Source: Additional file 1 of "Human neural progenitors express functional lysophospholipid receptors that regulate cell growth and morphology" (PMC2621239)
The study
The authors use hES-NEP cells, a stable, adherent neuroepithelial progenitor line derived from the human embryonic stem cell line WA09. They test whether these cells respond to the lysophospholipids lysophosphatidic acid (LPA) and sphingosine-1-phosphate (S1P), measuring second messengers, ERK phosphorylation, cell number and cell shape.

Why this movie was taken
It is the LPA recording in the live-cell morphology experiments; a companion movie shows S1P. Cells were incubated with 1 μM LPA, which was not washed out. Single panel, greyscale live-cell microscopy; no fluorescent marker is described. Cells were kept on a slide incubator at 37°C and 5% CO2, on a Nikon Eclipse TE2000-S microscope. Images were captured every 2 min, and the caption gives 18 h of incubation condensed into a 2 min movie. The frames shown carry no clock or scale bar, so the exact moment of LPA addition and the time of each frame are unsure. Many file frames are repeats.

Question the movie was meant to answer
Does LPA affect the shape or arrangement of these cells, and if so, how and over what time?

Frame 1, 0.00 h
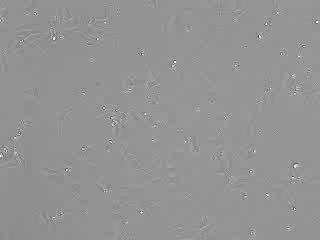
These are human neuroepithelial progenitors, dividing cells that resemble those of the early neural tube and grow here as an adherent layer. Their shape reflects a balance: integrin adhesions and Rac-driven actin protrusion keep cell bodies flat and processes extended, while actomyosin tension pulls them inward and cadherin contacts hold neighbours together. LPA can tip that balance. Several of its G-protein-coupled receptors couple through G12 to Rho and ROCK, and through Gi and Gq to ERK and phospholipase C [PMC4357610]; in other neural cells the Rho arm contracts the cortex and retracts processes within minutes. The experiment asks whether these progenitors respond similarly, and whether any change lasts while LPA remains in the medium.

At this first moment heavy compression preserves only the strongest edges, so how far the progenitors are spread or joined cannot be judged. Small refractile bodies and a few elongated processes or margins survive, and blank areas may still hold thin, spread cells. The bright points could be thicker or rounded cell bodies, mitotic cells or dead cells; one frame cannot separate these. No gathering into large aggregates is evident. Because the moment of LPA addition is unknown, this is a starting reference rather than a certain untreated baseline.

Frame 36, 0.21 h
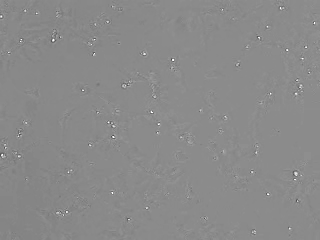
The progenitors form a connected sheet of flat, spindle-shaped and polygonal cells that covers about half the field and is joined by processes around open gaps. Over the first minutes this network largely holds its layout, so adhesion and tension appear roughly balanced. One central strand of cells is a possible exception: by 0.11–0.14 h it becomes thicker, brighter and more beaded as its fine side processes grow harder to see. That could be early local contraction, as expected if LPA receptors engage RhoA–ROCK, but it is too small and isolated to assign to LPA.

The fading of cell outlines between 0.14 and 0.18 h should not be read as mass retraction. It happens across the whole field within about one capture interval with a darker background, while refractile bodies and faint cell traces stay nearly in place, which fits a focus or illumination shift, perhaps from adding LPA or other handling. Whether thin processes withdrew at that moment remains unresolved; no aggregation is evident yet.

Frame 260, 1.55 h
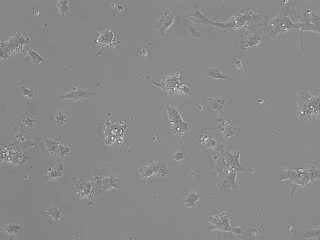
The progenitor network contracts into separate islands, with neighbouring cells drawn into compact clusters and bare substrate left between them. Most of this happens within minutes: by about 0.29 h the cells are already gathering into spiky clumps, by 0.36 h taut strands link them, and by 0.5 h the area they cover has roughly halved. By 0.66 h the bridge joining two central clusters has parted, and each side then shortens and compacts. Change is slower afterwards, though a lower-left chain still divides at about 1.4 h.

This is too fast for proliferation and looks like inward pulling: actomyosin tension overcomes peripheral adhesion while cell–cell contacts hold, so cells collapse together. LPA acting through G12/13 and RhoA–ROCK is the likely driver; in this cell line, LPA and S1P are reported to cause reversible rounding and a Rho kinase-dependent, Gi-independent process retraction [PMC4357610]. The movie itself shows neither the pathway nor an untreated control. The companion S1P culture stays a steady sheet for about 20 min, then collapses in the same way after its field is moved, so disturbance during addition could contribute in both. Elongated cells and strands persist, especially at upper right, so the response is uneven and not wholesale detachment. The beaded central strand I called too isolated was probably an early part of this contraction.

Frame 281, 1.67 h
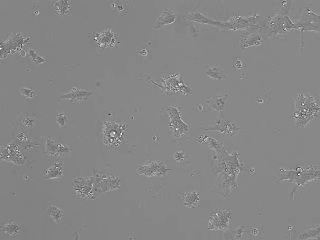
The progenitor islands have largely stopped collapsing and now remodel at their edges, so the contracted state persists while the cells stay motile. Most clusters keep their place and size over these few minutes, with no general return to the connected sheet.

Within islands, cells pack together: the two-lobed cluster below centre smooths into one elongated mass, then sends out a thin process by 1.67 h. Right of centre, a small cell stretches from its refractile partner toward the large neighbouring group and appears to meet it by about 1.63 h. Nearby, a ragged cell draws out into a spindle with a longer process, and another becomes more angular.

Cadherin adhesion and cortical tension probably hold the islands compact, while local Rac- or Cdc42-driven actin protrusion resumes at free margins. This could be early recovery as LPA receptors desensitise or LPA is degraded, but it is only local so far, and ordinary motility would look similar.

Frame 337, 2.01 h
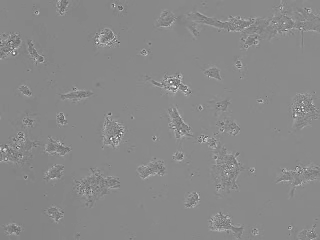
The progenitor islands stay contracted but keep exchanging contacts, so the collapsed state is dynamic, not frozen. Contacts form and fail in the same period. Beside the lower-right cluster, a small ragged cell is linked to it by about 1.84 h and remains attached as a tapering extension. In contrast, the small cell that had reached the large right-of-centre group shortens back toward its refractile partner by 2.01 h, so the contact I noted at 1.63 h did not last. The neighbouring spindle loses its long process early and ends as a lobed, compact body.

The lower-left double island blurs its internal boundary and pushes out its lower margin, probably cadherin-mediated packing plus actin protrusion. These opposing local outcomes argue against a uniform recovery from RhoA–ROCK contraction, though ordinary motility could produce them.

Within the left-central island, a large round refractile cell vanishes between 1.84 and 1.90 h, leaving smaller bright bodies. Mitosis is possible, but distinct daughters cannot be confirmed.

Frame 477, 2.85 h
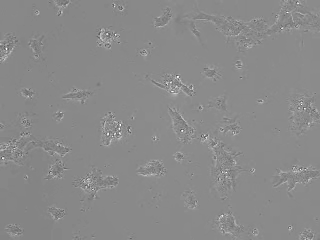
The progenitor islands now begin to re-spread and rejoin at some margins, so the balance is shifting modestly from contraction toward protrusion. At the left edge, a group extends a process toward its neighbour by about 2.43 h, meets it by 2.57–2.71 h, and the contact widens into a bridge of cells by 2.85 h. The upper-right strand parts from the adjoining sheet around 2.43 h, then reconnects, while the small cluster beneath it merges into a broader, flatter mass. The rod-like cell at upper left also spreads into a ragged shape, and the right-hand island flattens.

Rac-driven protrusion with cadherin contact probably explains this, perhaps as LPA receptor signalling wanes, though ordinary motility could contribute. Recovery is partial: the left-central and upper-left islands stay compact and refractile, and most gaps remain open. The two-lobed island below centre rounds into a smoother mass, suggesting tension still shapes it. A small body appears beside the left-central island by 2.71 h, possibly an extruded cell or fragment.

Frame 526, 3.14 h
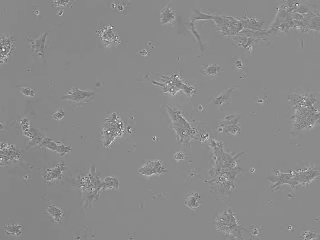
The progenitors keep trading contacts, so the re-spreading I described is not a steady rejoining. The bridge at the left edge fails: it thins to a narrow link by about 3.09 h and parts from the edge group by 3.14 h. Its remaining cells instead join a small beaded cell above that had elongated toward them. Right of centre, two small cells touch at about 2.89–2.94 h, then separate. The upper one becomes a slender spindle by 3.14 h while the lower compacts.

Protrusion is clearest at free margins. The cell near the left edge draws out tapered processes at both ends, and the upper-right strand's leading cell lengthens its downward process. Meanwhile the ragged cell at upper centre rounds up and most islands stay compact. Probably local Rac-driven protrusion competes with residual RhoA–ROCK tension, which could snap immature cadherin contacts. Ordinary motility could look the same, and gaps remain open, so net recovery is slight.

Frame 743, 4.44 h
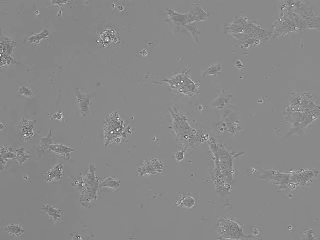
The progenitors now swap partners rather than steadily reassembling their sheet: cells crawl between islands, making contacts that last minutes to about an hour. At upper right, the strand narrows while the rounded cell at upper centre re-extends and meets its leading cells by about 4.22 h. By 4.44 h these cells have pulled free of the sheet as a flat, separate group. At the left edge, the failed bridge rejoins the edge group by about 3.35–3.57 h, loses the beaded cell by 3.79 h, then parts from the edge again by 4.44 h.

Single cells also repolarise. One spindle left of centre flattens, then realigns nearly at right angles, while the tapered upper-left cell withdraws its processes into a short rod. Shifting zones of Rac-driven protrusion and Rho-driven retraction probably underlie this, with tension breaking young cadherin contacts. The right-hand island spreads, but the left-central one stays compact and gaps persist. Contraction has thus relaxed only locally, and the movie cannot separate waning LPA signalling from ordinary motility.

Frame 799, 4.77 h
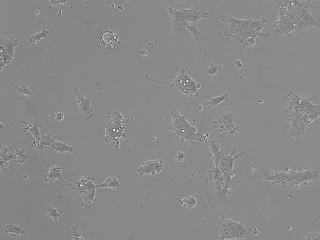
The progenitors keep pulling on one another while crawling, so contacts form and retractions occur within minutes. At the left, a ragged compact cell, probably the beaded one lost earlier, elongates toward the former bridge group, meets it by about 4.60 h and stays joined as a narrow column. Nearby, the lower-left island withdraws its tall upper process between 4.60 and 4.66 h. Its neighbouring cell rounds up as their link thins to a taut tether, which holds.

The central island also loses its long leftward process by about 4.55 h, leaving a thin strand on the substrate, and becomes rounder. This fits rear-type retraction: actomyosin shortens the cell faster than integrin adhesions release. Below it, the small round cell separates from its neighbour. In contrast, the upper-right island flattens and the upper-centre group lengthens its downward process.

Local RhoA–ROCK tension probably still competes with Rac-driven spreading. The gaps persist, so nothing here shows overall recovery, or separates LPA's effect from ordinary motility.

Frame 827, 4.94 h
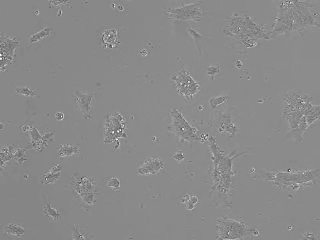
The progenitors' strained contacts now give way, and the freed cells recoil within minutes. The tether I said held beside the lower-left island parts by 4.80 h, and the released cell is round by about 4.86 h. At the left, the rightmost spindle breaks from its group between 4.86 and 4.89 h and shortens into a ragged, compact body. The cell it left extends a pointed process toward it, then mostly withdraws it by 4.94 h. At upper centre, the downward-trailing cell thins its link and separates. Such fast shortening fits stored actomyosin tension, probably ROCK-dependent, outlasting young cadherin contacts.

Spreading continues elsewhere: the spindle left of centre flattens into a broad-edged triangle, and the upper-right island reaches the adjoining sheet. Below centre, a smooth round cell becomes two smaller round bodies by about 4.89 h, probably cytokinesis, although blebbing in a dying cell is possible. Contact loss outweighs gain here, but whether LPA sustains it remains unresolved.

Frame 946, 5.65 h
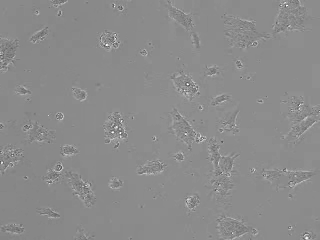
The progenitors keep cycling between spreading, contact and collapse, each island on its own schedule. At the left, the ragged group leaves its small round companions and links to the edge group by 5.06 h. The bridge holds until about 5.30 h and parts by 5.41 h, after which the group returns to those companions and flattens. The edge group, meanwhile, fuses its two lobes.

The triangular cell left of centre narrows, then rounds up between 5.30 and 5.41 h into a smooth, sharply outlined body that it keeps for the rest of this period. That could be mitotic rounding, which also uses cortical actomyosin and weakened adhesion, so it need not mean that LPA-driven contraction has returned. In contrast, the lower-left island elongates toward the neighbouring pair, the small cell right of centre fans out, and the upper-centre group re-reaches its separated follower by about 5.53 h. These gains suggest local Rac-driven protrusion.

Below centre, the two smooth bodies lose their round outlines and re-attach side by side from about 5.0 h, beside the small refractile body that was there before the split. Equal daughters flattening together support cytokinesis. The asynchrony suggests cell-by-cell switching rather than fresh collective contraction, but LPA's share remains unclear.

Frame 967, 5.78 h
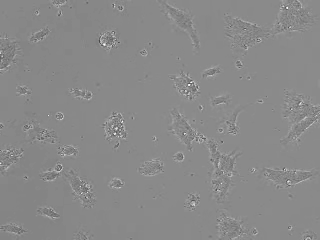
The progenitors lean toward spreading and contact over these few minutes, though some cells still contract. At upper centre, the follower and its group become one continuous tapering strand, so the contact regained at 5.53 h has strengthened. The upper-right island broadens, pushes its lower margin outward and renews its link to the adjoining sheet. The beaded cell beside the central island meets the column below by about 5.73 h. Right of centre, the fanned cell narrows while extending a long upward process, suggesting that Rac- or Cdc42-driven protrusion has become concentrated at one pole.

In contrast, the oval island below centre withdraws its tapered end, and a small ragged cell nearby becomes smooth and round, consistent with local actomyosin tension.

The compact cell left of centre, round for about 20 min, elongates at 5.70 h and pinches into two joined bodies by 5.74 h. That sequence and speed fit mitotic rounding followed by cytokinesis, so this is probably a division within the LPA-treated culture, although without a nuclear label two daughters cannot be proved.

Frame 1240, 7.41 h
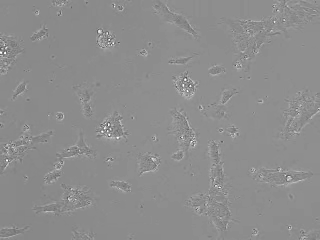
The progenitors now gain more contacts than they lose, and two islands grow by joining neighbours within about an hour, too fast to be mainly proliferation. Right of centre, the column pulls away from the central island by 6.05 h, links to the lower-right cluster by about 6.32 h, then takes in the small ragged cell beside it from about 7.03 h. The upper-right island extends downward to a refractile cell and broadens its junction with the adjoining sheet. Rac-driven protrusion followed by cadherin stabilisation probably underlies this.

Tension still breaks weaker links. The left ragged group spans to its compact neighbour by 6.14 h, tears in the middle by 6.49 h, and keeps only a thin tether that parts by about 6.78 h; the group then packs against the edge group. The upper-centre follower breaks away between 6.49 and 6.60 h and rounds up before re-spreading as a spindle, so its strengthened contact failed.

The two-lobed cell left of centre turns and spreads as two joined parts with a waist still visible at 7.39 h, consistent with daughters that re-attach side by side. Spreading now looks slightly more general, as expected if LPA signalling wanes, but compact islands and gaps persist.

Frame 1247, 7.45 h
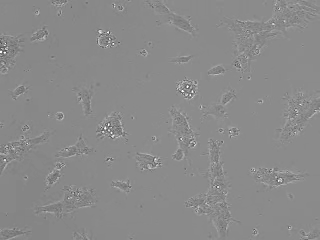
The progenitors adjust their outlines within minutes while island membership stays nearly fixed, so single-cell protrusion and retraction run faster than partner exchange. Several cells pull in processes at once. The peaked pair at left shortens its upward process, the spindle above the central compact island loses much of its long tip, and that island withdraws its spiky margin and becomes rounder. The large spindle at lower right also shortens its outer tip. Local actomyosin shortening, probably ROCK-dependent, fits this speed.

Protrusion continues alongside: the left-hand spindle shortens and turns, then regrows fine processes by 7.45 h, and the right-hand island pushes out its lower margin. The polygonal cell below centre draws up its lower edge while extending sideways.

The two-lobed cell left of centre loses its waist and forms one wedge. If it is a pair of daughters, as its earlier cleavage suggests, they are packing together; cytokinesis would have finished long before, so the lost waist does not argue against division. These small, mixed changes neither reverse nor confirm the wider spreading trend.

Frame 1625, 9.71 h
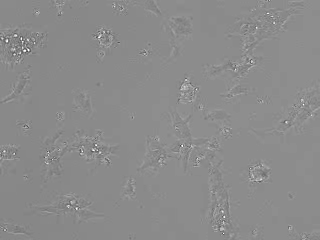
The progenitors keep shifting toward spreading and joining, and even a long-compact island now relaxes, so the contracted state is reversible although LPA was not washed out. At left, the peaked pair connects the edge group to the left-central island from about 8.43 h as that island elongates. The edge side parts by about 8.75 h, but pair and island stay joined and take in the small group below by 8.83 h, forming a broader, arched mass. The large group at the upper-left edge captures its small neighbour through a process by 8.58 h and incorporates it, while the left-hand spindle lengthens markedly by 9.33 h. The central column renews contact with the lower-right cluster and meets the polygonal cell by 9.71 h.

Rac-driven protrusion and cadherin adhesion probably outweigh RhoA–ROCK tension at these sites, perhaps as receptors desensitise or LPA is degraded; homologous desensitisation is documented for LPA1–3 expressed in another cell type [PMC4608732]. Contraction persists locally and can be abrupt: the lower-right spindle is fully extended at 7.82 h and a compact, blebbed mass by 7.86 h, so its ends let go within about two minutes, as expected when stored tension outlasts adhesion. It remains compact. Softer contrast from about 9.3 h may exaggerate flattening, but the new contacts formed before it, and wide gaps remain.

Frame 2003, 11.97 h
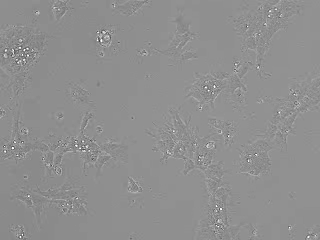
The progenitors now spread and reconnect widely, and two of the most compact islands relax, which is the strongest evidence so far that contraction is reversible with LPA still in the medium. The central island stays round until about 11.05 h, then flattens by 11.22 h just as a process from the neighbouring strand cells reaches it; those cells had parted from the upper-right island by 10.09 h. The lower-right spindle that collapsed earlier is spreading by 10.7 h and becomes a broad, angular sheet. Below centre, the polygonal cell and column merge into a spiky-edged fan by 11.22 h. At left, the large upper group takes in the spindle below, and the edge group joins the arched island by 11.97 h.

Rac-driven lamellae and new integrin adhesions probably now exceed RhoA–ROCK tension, perhaps as LPA signalling wanes, though without a control spontaneous spreading remains possible. Recovery is uneven: the round upper-left island stays compact and wide gaps remain.

Proliferation continues alongside. Right of centre, a flat cell rounds into a smooth ball by 9.90 h, cleaves into two equal bodies at 10.19–10.23 h, and both flatten by about 10.40 h. At left of centre, the pair from the earlier probable division stretches to the left-central island and comes apart by about 11.73 h into a flat cell and a spindle still held by that island; the spindle may instead be one of the island's own cells.

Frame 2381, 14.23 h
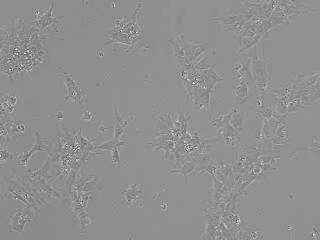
The progenitors continue to re-spread and join, and the round upper-left island, the clearest holdout, now gives way. It stays round and refractile until 13.10 h, begins to flatten by 13.13–13.17 h as a flat neighbour reaches its margin, and is a broad, spiky sheet by 13.5–13.8 h. So even this long-lasting contraction was reversible, and its late, quick release suggests a local switch in tension and adhesion, perhaps helped by the new contact, rather than a gradual field-wide decline. Image contrast sharpens across the field at about 13.27 h and adds edge detail, but the island had begun to widen before that.

At right, the angular sheet links the column to the right-hand island by 12.35 h and this arc largely persists, longer than most earlier contacts, although the column's own link to the lower-right cluster has held since about 6.3 h. Cadherin junctions may mature as pulling eases. The central island elongates and merges with the upper-centre group between 13.86 and 14.23 h.

Tension still breaks links: the lower-left group splits by 13.10 h, and the arched island's connection to the edge group is lost. Waning LPA signalling, with Rac-driven spreading outweighing RhoA–ROCK tension, remains plausible but untested.

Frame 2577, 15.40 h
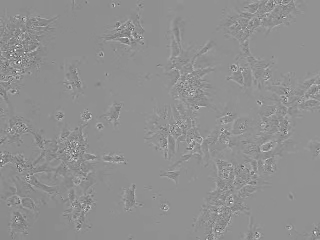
The progenitors now close one of their larger gaps, so re-spreading begins to restore sheet-like continuity rather than only enlarging separate islands. Right of centre, the small column of cells flattens while the fan-shaped island below centre reaches toward it. Contact forms by about 14.82 h, a broad cell spans them at 15.02 h, and thin cells fill the space toward the right-hand arc by 15.21–15.40 h. The upper-right sheet also joins this network through a narrow neck by 14.82 h, which holds. Rac-driven lamellae and cadherin junctions probably explain this; an hour is too short for proliferation to fill it.

Tension remains. The spindle left of centre leaves its partners by 14.43 h, touches the fan, then detaches and shortens by 15.21 h, while the left-central island's rightward cell stretches and parts by 15.40 h. Within the new sheet, one cell becomes oval and sharply outlined, possibly entering mitosis. The durable arc supports maturing contacts, but waning LPA signalling remains unproven.

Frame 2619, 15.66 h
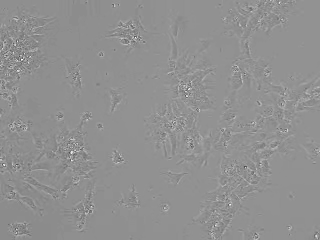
The progenitors' newly joined right-hand network holds while less-anchored cells at left still snap, recoil and crawl, so junction strength now seems to decide who stays spread. The cell that had parted from the left-central island shortens from a long rod to a compact body between 15.40 and 15.49 h, and the island's facing stump withdraws. This fits release of stored actomyosin tension, probably ROCK-dependent. At lower left, a tall cell collapses by about 15.61 h, and the small group above loses its link to the left-central island.

The spindle left of centre shows ordinary polarised migration: it elongates, broadens at its upper end by 15.57–15.61 h, then shortens its trailing tail by 15.66 h, as expected for Rac at the front and Rho at the rear. The left-central island also thickens its process to a small round cell.

The oval cell within the right-hand sheet divides: it lengthens into two joined bodies by 15.43 h, which separate by about 15.54 h and flatten in place. The progenitors can thus complete cytokinesis inside the re-formed sheet without breaking it. Overall, recovery persists but LPA's role stays unresolved.

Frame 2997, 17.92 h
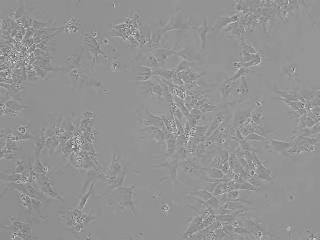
The progenitors end as a broad, re-spread network, but one whose junctions still turn over. The central island and the fan below it have become one long band of flat, elongated cells that packs against the column and lower-right cluster, and the old boundaries between these islands fade from about 16.4 h. Rac-driven spreading plus cadherin contact probably explains this, with proliferation able to contribute little over two hours.

The right-hand arc corrects my reading of durable, matured contacts. A round opening appears within it by about 16.15 h, leaving two limbs. The lower limb is drawn into a taut strand and parts by 16.79 h; the upper one thins from about 17.0 h and parts between 17.29 and 17.37 h as the right-hand island draws away and compacts. An angular cell touches back across lower down from about 17.5 h and joins them more broadly by 17.92 h. So tension can still open a hole in the sheet and unzip its edges one after the other. The narrow neck to the upper-right sheet also thins and is no longer clear by 16.79 h.

At left, the compact cell beside the left-central island spreads between 17.16 and 17.54 h, then contacts that island by 17.92 h. Early contraction was therefore largely, though incompletely, reversible without washout. Receptor desensitisation or LPA breakdown is plausible, but untested here.

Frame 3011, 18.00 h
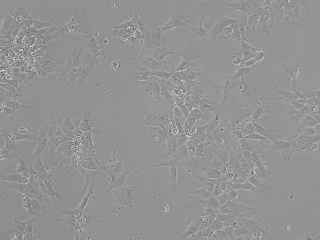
The progenitors hold their re-spread network through the last few minutes, with no new collective contraction and no full return to the starting sheet. The central band and its links to the column and right-hand island persist, while individual cells still probe and pull. The small cell above the right-hand island meets it through a thin process by 18.00 h, and the forked cell below the central band keeps a long sideways process and a distinct downward one, probably Rac- or Cdc42-driven protrusion. Fine processes that appear abruptly by 17.93 h are partly restored image detail, so they are not evidence of a sudden burst.

A narrow neck of cells again seems to tie the angular chain to the upper-right sheet, so my earlier loss of that link may have been temporary or a visibility problem.

Across the recording, rapid clustering gives way to slow, uneven re-spreading. That fits transient RhoA–ROCK contraction after LPA, but the pathway and LPA's causal role remain inferences from this movie.

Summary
Neuroepithelial progenitors hold their shape by balancing actomyosin tension against integrin adhesion, Rac-driven protrusion and cadherin contacts. They began as a connected sheet of flat, spindle-shaped and polygonal cells covering about half the field (clearest at 0.04–0.14 h; compression hides most of it at 0.00 h). Between about 0.22 and 0.36 h they pulled together into compact clusters, too fast for proliferation and consistent with RhoA–ROCK contraction, and by 0.5 h their covered area had roughly halved. From about 1.7 to 6 h the islands stayed mostly contracted but dynamic: cells probed, joined, parted and recoiled, and contacts usually lasted minutes to about an hour. Joining gained ground from about 6–7 h, but covered area stayed near a third of the field until about 11 h, then rose to about half by 17–18 h. Long-compact islands relaxed at 11.22 h (central) and from 13.13 h (upper left), and a larger gap began closing at 14.82–15.40 h. At 18.00 h the cells formed broad, multicellular networks with fine processes, but wide gaps remained. Cells kept dividing: clear or probable divisions occurred at about 4.88, 5.74, 10.19 and 15.43 h, and others may have been missed. Receptor pathways were not visible.

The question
The movie answers this partly. During LPA incubation the progenitors changed both shape and arrangement: the sheet seen until about 0.14 h became clusters by about 0.36 h, and by 1.55 h most were separate islands. Frames at 2.85 and 5.65 h show the persistent compact state; 11.97, 13.48 and 18.00 h show slow, uneven re-spreading without washout. So the response looks rapid and largely, though incompletely, reversible. This agrees with the reversible rounding and Rho kinase-dependent, Gi-independent process retraction reported for this line with LPA and S1P [PMC4357610]. The companion S1P culture also stayed a steady sheet for about 20 min, collapsed, and re-spread mainly after about 10 h. Causation is not established by the movie alone: neither recording is a vehicle control, LPA's addition time is unknown (a field-wide brightness step at 0.14–0.18 h may mark it), and handling could contribute. Contrast steps near 9.3 and 13.27 h limit fine comparison of spread area. Receptor or ROCK dependence cannot be judged here.

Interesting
1. Islands recovered asynchronously. The upper-left island stayed round until 13.10 h, then flattened within about half an hour. It and the central island both began to flatten as a neighbour's process reached them, whereas the collapsed lower-right spindle re-spread without an obvious new contact. Local tension, adhesion or contact thresholds may govern release, rather than LPA concentration alone. Confidence: high for timing, low for mechanism. Test: image a RhoA biosensor and traction forces, with LPA re-dosing or ROCK inhibition.

2. Contact lifetimes differed widely. Many early links failed within about an hour, yet the column stayed joined to the lower-right cluster from about 6.3 h; the right-hand arc persisted from 12.35 h until a hole opened in it at 16.15 h and its limbs parted at about 16.8 and 17.3 h. Junctions may mature as tension falls, although they remain breakable. Confidence: low to moderate, because few contacts were followed. Test: track labelled N-cadherin and contact lifetimes with and without LPA.

3. The final network regained about the starting covered area but not the starting layout: dense multicellular bands and islands remained among wide gaps. Transient contraction may leave a lasting reorganisation, or division and ordinary migration may produce it. Confidence: moderate for the arrangement, low for cause. Test: track labelled nuclei in vehicle and LPA cultures, with proliferation blocked in some.

